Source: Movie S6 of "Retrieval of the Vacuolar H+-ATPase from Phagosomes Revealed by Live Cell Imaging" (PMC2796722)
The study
The authors feed yeast to living Dictyostelium discoideum amoebae and film the V-ATPase, the proton pump that acidifies endosomes and phagosomes, as phagosomes mature. Yeast are used because they are large and keep their shape inside the cell.

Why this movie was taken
It is one of several recordings of cells late in the phagocytic pathway, made 2 to 4 h after mixing with living, unlabelled Saccharomyces cerevisiae. The AX2-214 cells express VatM-GFP (green, a transmembrane subunit of the V-ATPase) and mRFP-LimEΔ (red, a probe for filamentous actin). Phagosomes whose membranes carry the V-ATPase appear outlined in green; the yeast themselves carry no label. Cells lie in buffer under a thin agarose layer. Single view, both colours merged, spinning-disc-type confocal system (Perkin-Elmer UltraView, 100x objective). Images in this study were taken every 0.5 or 1 s, but the interval between movie frames is not given; no clock or scale bar is visible in the frames supplied.

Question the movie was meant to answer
How do V-ATPase and actin labelling around individual yeast-containing phagosomes change over time, and what becomes of those phagosomes?

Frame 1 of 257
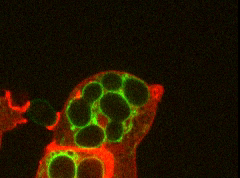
Dictyostelium amoebae eat by wrapping particles in an actin-driven cup; from other work, the sealed phagosome sheds this actin and within 2 to 3 minutes gains V-ATPase, which pumps in protons for digestion. Later the pump is retrieved, the compartment neutralises and acquires actin, and exocytosis expels the remains [PMC5900056]. Here VatM-GFP reports where the pump sits, not pH itself, and mRFP-LimEΔ reports filamentous actin. Because yeast keep their shape, each phagosome can be followed, so the movie can test whether pump and actin exchange places before a phagosome's fate is decided.

The central cell is heavily fed and mostly in the pump-bearing stage: several tightly packed phagosomes carry continuous VatM rims with little actin. Stages already differ, because the two uppermost rims are only about half as strong as that of the single phagosome lowest in the cell. Some rims are lobed, probably moulded around budding yeast. VatM-positive small vesicles and tubules fill the gaps, and could be endosomes or contractile vacuole network, which also carries the pump. One actin patch sits in the notch between two lobes near the cell's edge.

The neighbouring cell below holds one strongly VatM-labelled phagosome and one much weaker; thick actin lines the contact between the cells. Beside them, a particle, probably yeast, lies between two cells that both press actin-rich cups against it. Its faint rim resembles that of free yeast in companion recordings, so it is probably autofluorescence and cannot separate uptake from recent release.

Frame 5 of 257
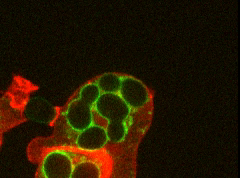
The phagosomes hold their stage while the actin cortex reorganises around them. Every VatM rim in the central cell persists, and the actin patch in the notch between two lobes fades without spreading or any loss of pump there. It was therefore transient, not the start of a late-stage actin coat.

Actin turns over fastest at the cell surfaces. The left cell's cup opens beside the particle rather than onto it, correcting my earlier reading: its lips rise around an apparently empty space, form a ring and then fill with actin, probably a macropinocytic cup or ruffle closing, with collapse or a shift in focus also possible. The particle stays put, its rim still faint, and the central cell keeps its actin arc against it without advancing.

The central cell's actin-rich projection on the far side shrinks while a rounded lobe, apparently its own, pushes out beside the lower cell. The lobe's thin cortex and dim interior would fit a bleb or a broad pseudopod.

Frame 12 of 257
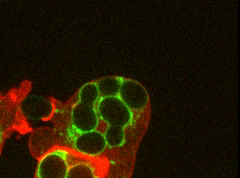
The central cell now grips the outside particle more firmly. Its actin arc thickens and curves into a shallow cup, with the lower lip creeping partway around the surface. This favours attempted uptake over recent release, although the cup covers only one side and could stall. My earlier "without advancing" no longer holds. Small VatM-positive vesicles pass close behind the cup, but the particle's rim does not brighten, as expected if it is not yet enclosed.

The left cell's actin-filled ruffle rounds into a finger and shrinks, then new actin-rich protrusions appear lower down, so it is probably recycling actin between sites. The central cell's lobe widens while its cortex thins, again compatible with a bleb or a broad pseudopod.

Every internal phagosome keeps its VatM rim, while VatM-positive vesicles or tubules gather between two of them; whether they deliver or retrieve pump is unclear. Faint actin is again visible at the bilobed phagosome's notch, so calling that patch simply transient was premature.

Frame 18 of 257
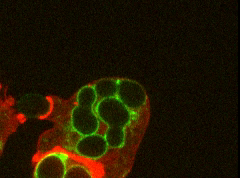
The two cells competing for the outside particle now behave differently: the central cell holds on while the left cell draws back. The central cell's cup becomes more even, its upper lip thickening to match the lower, so actin now lines the whole contact. The lips still cover only one end, and the particle's rim stays faint, so this remains attempted uptake without closure. The left cell withdraws its ruffle and puts out thin actin spikes that come and go, either filopodia or retraction fibres, before a small actin knob forms beneath the particle.

The central cell's lobe shrinks back as VatM-positive vesicles appear within it. Organelles entering support its continuity with the central cell, but do not settle bleb versus pseudopod.

The VatM cluster between the bilobed phagosome and its lower neighbour disperses, yet both rims persist. That suggests mobile endosomes or contractile vacuole membrane passing through, rather than wholesale pump retrieval. Actin returns to the notch as a small spot without spreading, so it is probably a recurrent local patch.

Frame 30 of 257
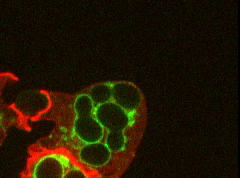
The left cell re-engages the outside particle, so its withdrawal, which I read as drawing back, was only a pause. Its actin knob quickly spreads into a sheet beneath the particle, then bends away and thickens into a ruffle, while a second actin-rich lamella rises and curls over with a gap still between it and the particle. These could be the lips of a broad cup or independent ruffles. The central cell keeps its actin arc and extends the lower lip a little further under the particle. Neither cell encloses it, so both may be trying to engulf the same particle, each blocking the other's closure.

The lower cell's actin also spreads into ruffles at its free edge. Internally, the notch spot disappears while every VatM rim persists. VatM-positive membranes enlarge beside the right-hand bilobed phagosome, and small ring-like vesicles gather near the left one. This could be pump traffic or contractile vacuole membrane, but no phagosome has visibly lost its pump or gained an actin coat.

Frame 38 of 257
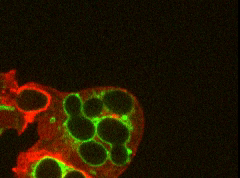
The central cell's stalled cup now advances. Its upper lip creeps and then sweeps over the particle, while its lower lip meets the left cell's actin sheet underneath and the left cell's ruffled lamella closes the gap at the far end. Actin now almost surrounds the particle in this plane, but both cells contribute, so this is not yet proof of a sealed phagosome; no VatM has arrived around it.

Beneath the cup, the central cell abruptly throws out a round, organelle-free lobe with very little cortical actin. This is probably a bleb, in which pressure drives membrane off the cortex and cytosol flows in. Its outline then blurs into the cell body, and a VatM-positive vesicle lies at its edge.

Inside, new actin fills the wedge between the right-hand bilobed phagosome and the two uppermost ones. It hugs the bilobed phagosome's upper face but borders all three, so its owner is uncertain. All three keep their VatM, so it could be an early coat on one of them or a transient patch; pump loss has not visibly come first.

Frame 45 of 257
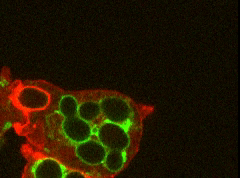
The central cell is now closest to completing uptake. The last gap at the particle's far end fills with thick actin, leaving a continuous ring in this plane. The cell's cytoplasm now also arches over the top, so it is probably winning, although the neighbour still abuts the closing end and a seal outside this plane is unproven. VatM has not arrived, as expected for a phagosome that has not yet shed its actin.

Below the cup, a lobe suddenly fills the gap between the cells. A thin actin line separates it from the central cell's body. That line could be old cortex left behind a bleb, or the boundary with a neighbour's protrusion. On the free side, the central cell quickly pushes out an actin-rich spike.

The actin in the wedge leaves the right-hand bilobed phagosome's face, shrinks into the gap beneath the two uppermost phagosomes and weakens. All three keep VatM, which favours a transient patch over an early coat on any of them. The small VatM ring near the left bilobed one disappears, and a faint, larger VatM outline emerges there, perhaps contractile vacuole membrane.

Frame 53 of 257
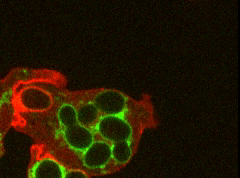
The left cell, rather than retreating, sends an actin-rich pseudopod over the central cell's back. It starts as a round bulge and then quickly extends as a tongue along the outside of the arm holding the particle, with VatM-positive vesicles following into its base. Dense actin lines the contact. The central cell's cytoplasm still separates the tongue from the particle, so the left cell may be trying to engulf the neighbour's particle-filled arm, or simply crawling over it.

Around the particle, actin thins on the sides facing the central cell's interior but stays thick at the closing end. This fits actin disassembling from the cup base as uptake finishes, although sealing is unproven and VatM is still absent.

The actin line across the lower lobe dissolves and the cytoplasm becomes continuous, favouring a bleb whose old cortex was dismantled. The faint, large VatM outline breaks into small vesicles and vanishes, consistent with contractile vacuole discharge or movement out of focus. The free-side spike broadens into a pseudopod, while the internal phagosomes keep their VatM rims.

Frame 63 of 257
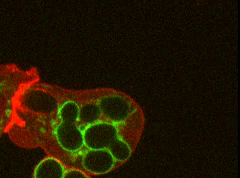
The new phagosome is shedding its actin coat, the strongest sign yet that the central cell has won the particle. The thinning at the cup base continues along the sides until the inner face is nearly bare, with a faint arc left above. Thick actin persists only toward the left cell, where the cells' cortices and the last of the cup cannot be separated. VatM-positive vesicles and a thin tubule lie between this phagosome and the left bilobed one, but no VatM rim has formed, so any pump delivery is still to come.

The left cell's tongue rapidly shortens to small ruffles, weakening the idea that it was engulfing the arm. The central cell swells another smooth lobe below the contact, probably a bleb, with an actin remnant at its base, while its free-side pseudopod collapses into a rounded, actin-poor edge.

The smaller of the two uppermost phagosomes loses much of its VatM label as pump-bearing membranes around it clear away, while the older single phagosome keeps its full rim. This could be early pump retrieval, although part of the drop is neighbouring membrane leaving. The larger one dims only slightly, so a focus shift is possible there. No older phagosome gains actin.

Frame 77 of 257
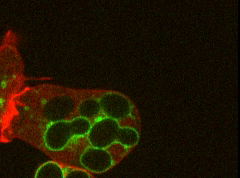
The central cell has almost certainly sealed its catch: the yeast now travels freely inside it as a new phagosome. The last actin arc and patches disassemble, then the phagosome leaves the contact, turns and moves inward until cytoplasm separates it from the left cell. The thick actin that stays behind therefore belongs mainly to the cell-cell contact. The inward movement is probably motor-driven transport along microtubules, though flow of the surrounding cytoplasm could contribute. VatM-positive vesicles pass close by, but no rim has formed, so the phagosome is in the gap between actin loss and pump acquisition.

The left bilobed phagosome swings its smaller lobe toward its neighbour while keeping its VatM rim, and the pump-bearing membranes between them rearrange. The two uppermost phagosomes now part ways. The larger one's rim recovers, so its slight dimming was probably focus. The smaller one's falls further, to a little over half its strength early in the movie, without gaining an actin coat, which makes pump retrieval the likelier reading for it alone. The central cell absorbs its lower lobe into a tapered outline, while the left cell extends away along its free side and puts out a thin actin spike, probably a filopodium.

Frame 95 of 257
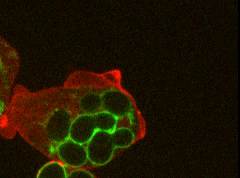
The new phagosome is probably starting to acquire V-ATPase. As it turns and moves deeper to join the older phagosomes, VatM-positive vesicles collect around it and a faint, patchy fringe appears on its membrane, mostly facing open cytoplasm. These could be docked vesicles delivering pump, but fusion is not resolved and the fringe is far weaker than the older rims; signal on its inner side may belong to its neighbour. A small actin spot appears beside it, then vanishes without becoming a coat.

Meanwhile the central cell appears to reverse polarity. Contact actin thins to one bright focus as the left cell draws away, and a thin actin band then forms along the opposite free side, spreads around that end and rapidly grows into a broad lobe and ruffles. Loss of the contact may free actin and regulators for a new front, though the two events could be independent.

The older phagosomes shuffle and pack together, but all keep VatM, so none is visibly nearing release.

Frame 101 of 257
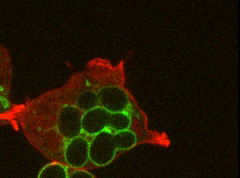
The central cell now polarises away from its neighbour, strengthening the reversal suggested earlier. The actin band along its free end condenses at the lower corner and within a few frames drives out a narrow pseudopod, while cortex just above it thins, as if one front had outcompeted the rest. A second front persists on the upper side, where ruffle peaks join into an actin-edged loop that then partly fills in, perhaps a macropinocytic cup closing or folding. At the old contact, cytoplasm withdraws into a rounded rear and actin draws out into a branching strand between the separating cells, probably adhesion under tension or retraction fibres.

The new phagosome presses further into the cluster. VatM puncta dot its upper edge and a thin tubule reaches its outer side, but its rim remains faint and patchy, so pump delivery looks gradual and fusion unproven. The lower-left phagosome turns upright as the cluster repacks. Older phagosomes keep VatM and gain no actin coat; VatM-positive vesicles enter the base of the upper lobe.

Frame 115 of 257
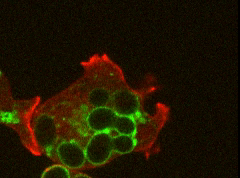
The new phagosome leaves the cluster and returns to the left-cell contact, so its inward journey was not one-way. It tilts, slides across the cytoplasm, then turns upright against the contact. VatM-positive vesicles and tubules fill the space behind it. Its own rim weakens as it leaves them, so part of the earlier fringe was neighbouring membrane, but a faint rim travels with it, about twice as strong as when it was bare. It has therefore probably gained a little pump.

The contact does not break as I expected: its actin strand opens into a V, then a broad arc as the left cell widens against the central cell. Pressing or renewed engulfment are both possible, and the two cortices cannot be separated.

The central cell rebuilds its opposite fronts. The narrow pseudopod collapses, the upper lobe's actin fades and then reforms at its tip, and cortical puncta precede two projections around an empty concavity, perhaps a macropinocytic cup.

The two uppermost phagosomes show no lasting further loss: the smaller stays pump-poor, the larger keeps a clear but modest rim, and the bilobed rims stay bright. No actin coat appears.

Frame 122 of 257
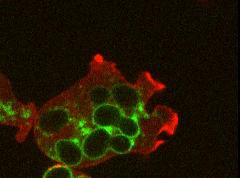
The left cell now lets go, showing that most of the thick contact actin was its own and arguing against renewed engulfment. The arc thins, draws into a drooping finger and withdraws with that cell, leaving the central cell a smooth, actin-poor rear, with the two still touching at most narrowly.

The new phagosome turns from upright to oblique as the contact narrows. VatM puncta appear along its edge and its rim becomes slightly more continuous, though still much weaker than the older ones. This is compatible with gradual pump delivery, but tightly docked vesicles or a focus change could contribute. Nearby VatM-positive membranes gather into brighter clumps.

At the opposite front, the two projections broaden and their actin caps advance outward, leaving the concavity open, so competing pseudopods now look likelier than a closing macropinocytic cup. A VatM-positive vesicle enters the lower lobe behind its cap, while the upper lobe's actin shrinks to a knob.

Of the two uppermost phagosomes, the smaller stays pump-poor and the larger begins to dim slightly; neither has an actin coat.

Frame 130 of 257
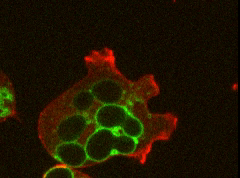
The two cells finally separate: the left cell's last contact tapers, breaks and leaves a short trailing thread, probably a retraction fibre. The central cell rounds its freed rear and keeps actin mainly at several competing fronts. The upper knob rapidly widens into a two-pointed ruffle, a small actin-rich protrusion grows at the lower corner, and the projection between the concavity and the upper lobe shrinks as its actin thins.

The new phagosome quickly turns upright and moves inward from the rear. The VatM-positive membranes beside it disperse, yet its own faint rim holds, so this weak label is probably on the phagosome itself and pump gain has merely paused.

The two uppermost phagosomes shift toward the rear. The larger one's VatM rim weakens by about a quarter while its outline stays crisp and the older single and bilobed rims stay bright, so pump loss is likelier than blur or bleaching. It follows the same loss on the smaller one, still without an actin coat. VatM membranes between the bilobed phagosomes open into a small loop, probably vesicles or tubules rearranging.

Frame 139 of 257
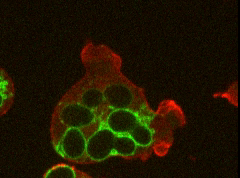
The central cell resolves part of its competition between fronts, and its body moves toward the winner. The middle projection loses its actin cap and is absorbed, so the concavity beside it never closes as a cup. The lower-corner protrusion also shrinks as its actin fades. Between them, actin on the larger lobe concentrates at two corners, which then swell abruptly into a curved ruffle and a small actin-edged ring, possibly macropinocytic cups or folded ruffles. The upper lobe persists, but its bright tip thins to a weak rim, while the rear advances, probably by contraction.

VatM-positive vesicles and tubules gather behind the winning lobe and largely stop at its base, perhaps excluded by dense actin. As the lower-left phagosome turns upright, similar membranes fill the rear corner beside it.

The new phagosome turns horizontal and resumes pump gain: VatM dots its edge and its rim starts to brighten and close, even where it faces open cytoplasm. Meanwhile the larger uppermost phagosome falls to about half its original VatM, as weak as its smaller companion. Both are now pump-poor, and neither has an actin coat.

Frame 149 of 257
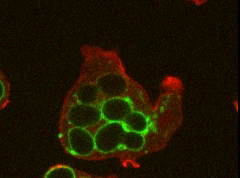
The central cell commits its larger lobe to a single front, and organelles follow once the actin thins. The lobe's lower actin ring disperses almost at once without leaving a visible vesicle inside, so a folded ruffle is likelier than a completed macropinosome. The upper ruffle instead condenses into a cap, weakens, and ends as a dense knob while the lobe fills out and swings upward. VatM-positive vesicles, earlier held at the base, stream past it as its interior clears, which supports exclusion by dense actin.

A new actin patch on the underside grows into a small forked projection, perhaps a ruffle or a nascent cup with no particle. The upper lobe briefly rounds up an actin-edged tip, then loses much of its actin as a VatM punctum enters its base.

Inside, the cluster shifts forward together and VatM membranes between the bilobed phagosomes repeatedly close and reopen a small loop. The new phagosome now carries a VatM rim around almost its whole circumference, more than half as strong as the older single one, so it has very probably acquired pump. The two uppermost phagosomes stay pump-poor and still have no actin coat.

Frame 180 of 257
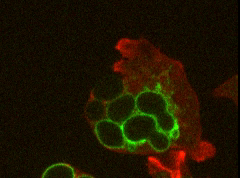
The larger pump-poor phagosome very probably opens to the outside. Both uppermost phagosomes first gain actin: patches almost encircle the smaller one, then an arc partly lines the larger one, and both fade. Near the end, the larger one lies at the cell margin and the cortex over its outer face thins and breaks within a few frames, until about a third of its circumference faces the medium. Actin gathers as a spike at the lip beside the smaller one. Neighbouring phagosomes stay sharp, so a focus change is unlikely to explain this. The order, weak VatM, then brief patchy actin, then opening, fits exocytosis, although the first fusion pore is not resolved. The smaller one stays enclosed.

The new phagosome holds its continuous VatM rim even away from nearby vesicles, so its pump gain has levelled off below the older rims.

The upper lobe is absorbed as the larger lobe spreads into a broad front, whose actin-rich projections curl back toward the opened phagosome. VatM-positive membranes line the cluster's leading side, while a bright clump between three phagosomes grows and then thins. An actin-rich neighbour advances from below to the central cell.

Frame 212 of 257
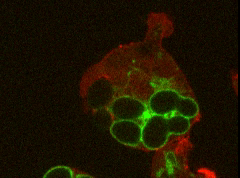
The cell now expels the smaller pump-poor phagosome, after the larger. Actin first gathers at both edges of its outer face and thickens into a crescent, then breaks up, and the cover over it disappears late in the interval. A faint disc remains beyond the margin, and actin lines the pocket it leaves beside the neighbouring phagosomes. This repeats the order seen in its companion, weak VatM then actin then opening, and fits exocytosis, though no fusion pore is resolved.

The larger yeast, whose outer face was already open to the medium, draws a new response. The front sends an actin-rich arm down its exposed side, and actin lines its inner face, forming a cup. This is probably an attempt to recapture it, although the front could simply be folding over it.

The pump-bearing phagosomes, both single and bilobed, keep continuous rims, so these fates are individual. A VatM-positive ring-shaped vesicle beside the right bilobed one detaches, shrinks and vanishes, perhaps a discharging contractile vacuole, while pump-bearing membranes concentrate between phagosomes. The neighbour from below presses an actin-rich front against the central cell, whose corner lobe retracts as a narrow pseudopod extends opposite.

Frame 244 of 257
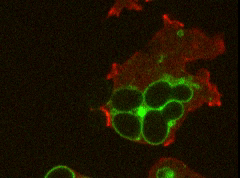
The cell fails to recapture the larger yeast, and both expelled yeast stay outside. The arm around it collapses early and quickly, leaving an actin scrap and then a faint disc beyond the margin. The smaller disc lies beside it. Because both lost most of their VatM, gained actin briefly and then lost their outer cover, exocytosis of both is almost certain, although no fusion pore was resolved.

At the exit side, VatM-positive membrane collects between the two discs, rounds up into a ring-shaped vesicle against the cell margin and then vanishes. It may be a contractile vacuole discharging there. A thread persists, and an actin strip then thickens along the same stretch of cortex, perhaps adhesion to a released yeast or local contraction. It lies outside the VatM rims, so it is not a phagosome coat.

The lower cell detaches while the central cell turns to new fronts: puncta on its opposite flank grow into ruffles, then a broad pseudopod, and VatM-positive membranes follow into its base. The lower bilobed phagosome swings into its neighbour's notch, displacing the membranes between them. All remaining phagosomes keep VatM, although the upper single rim looks weaker.

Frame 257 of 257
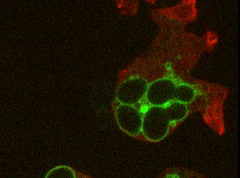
The central cell crawls away from its release site, which strengthens the case that both pump-poor yeast are outside. Its exit-side actin strip weakens to a patch and fades, the thread disappears, and the margin pulls in while the faint discs stay behind. The strip therefore looks like temporary adhesion or contraction.

Actin now builds mainly at the leading fronts. The upper cap slowly widens into a sheet, then abruptly flares into an actin-rimmed lamella at the neighbouring cell, while the lower front fills out and stretches into a point. The protrusion between them narrows to a ring-tipped knob, perhaps a small ruffle or macropinocytic cup.

The VatM vesicle in the upper lobe moves back and fades from view, as pump-bearing membranes send a ring-tipped stalk forward from the cluster, probably remodelling endosomes or contractile vacuole.

The four remaining phagosomes keep continuous VatM rims without actin coats, and the upper single one shows no further weakening. Pump loss, brief actin and probable exocytosis thus occurred phagosome by phagosome. The pump declined gradually on each of the two expelled ones, although vesicles carrying it away were not resolved.

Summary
Dictyostelium engulfs yeast with actin, digests them in phagosomes acidified by the V-ATPase and expels the remains. VatM-GFP shows where the pump is, not pH. The frame interval is unknown, so times are frame numbers.

Two cells contest one yeast from frame 1. The central cell's cup surrounds it by 38–45, loses most of its actin by 63 and carries it inward by 77, with no VatM rim yet. A faint, patchy rim forms over 85–101, partly persists while the phagosome moves away, then brightens and becomes nearly continuous at about 137–149. It levels off at roughly 60% of the older single rim.

The two uppermost phagosomes start with about half the VatM of the older single one and lose more, one after the other: the smaller mainly over 53–77, the larger over 117–137. Each falls to about half its starting strength. Actin patches appear on both at 151–159. The larger opens to the medium at 173–177. The smaller gains an actin crescent at 191–199 and opens by 208–211. The cell reaches an arm around the larger yeast (200–213), fails to recapture it by 219, and crawls away from both faint discs by 257. Both bilobed phagosomes and the older single one keep their pump. The cell changes direction repeatedly, with actin-rich fronts competing.

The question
The movie answers it largely. Pump falls first, patchy actin follows, then the phagosome opens, separately for each of two phagosomes. The older single rim changes little during either loss, which argues against bleaching or general defocus. A companion recording from the same study shows the same order, also with partial actin rather than a complete coat. Other work shows that actin made through the WASH complex drives V-ATPase removal [PMC5450189]. Here, actin did lie in the wedge beside both uppermost phagosomes at 36–46, before the smaller one's loss, but its owner is unclear. Three older phagosomes keep VatM without a lasting coat. The new one shows the opposite sequence, actin loss (45–77) then pump gain (85–149). Vesicles removing the pump and fusion pores were not resolved.

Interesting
1. Two cells press actin against one yeast, and the central cell closes its cup only after a long stall (1–63). Each may block the other's closure; macrophage pairs pull on a single red cell in a similar contest [PMC3022777]. The contest is clear, the blocking a guess. Removing one cell with a micropipette, or comparing closure times for yeast touched by one or two cells, would test it.

2. The new phagosome gains pump in two steps (85–101 and 137–149), each shortly after one of the uppermost pair has lost it (53–77 and 117–137). Pump might be recycled from old phagosomes to young ones. Confidence is low, because this is one cell, endosomes could supply the pump and some membranes may be contractile vacuole. Photoconverting tagged VatM on one old phagosome, with a contractile vacuole marker such as dajumin, would trace it.

3. VatM-positive membranes stop at the base of an actin-rich lobe (139), then stream in as its actin clears (149). Dense actin may exclude organelles. Confidence is moderate for the timing and low for cause. Tracking vesicles during local actin disruption, while monitoring microtubules, would separate exclusion from altered transport.

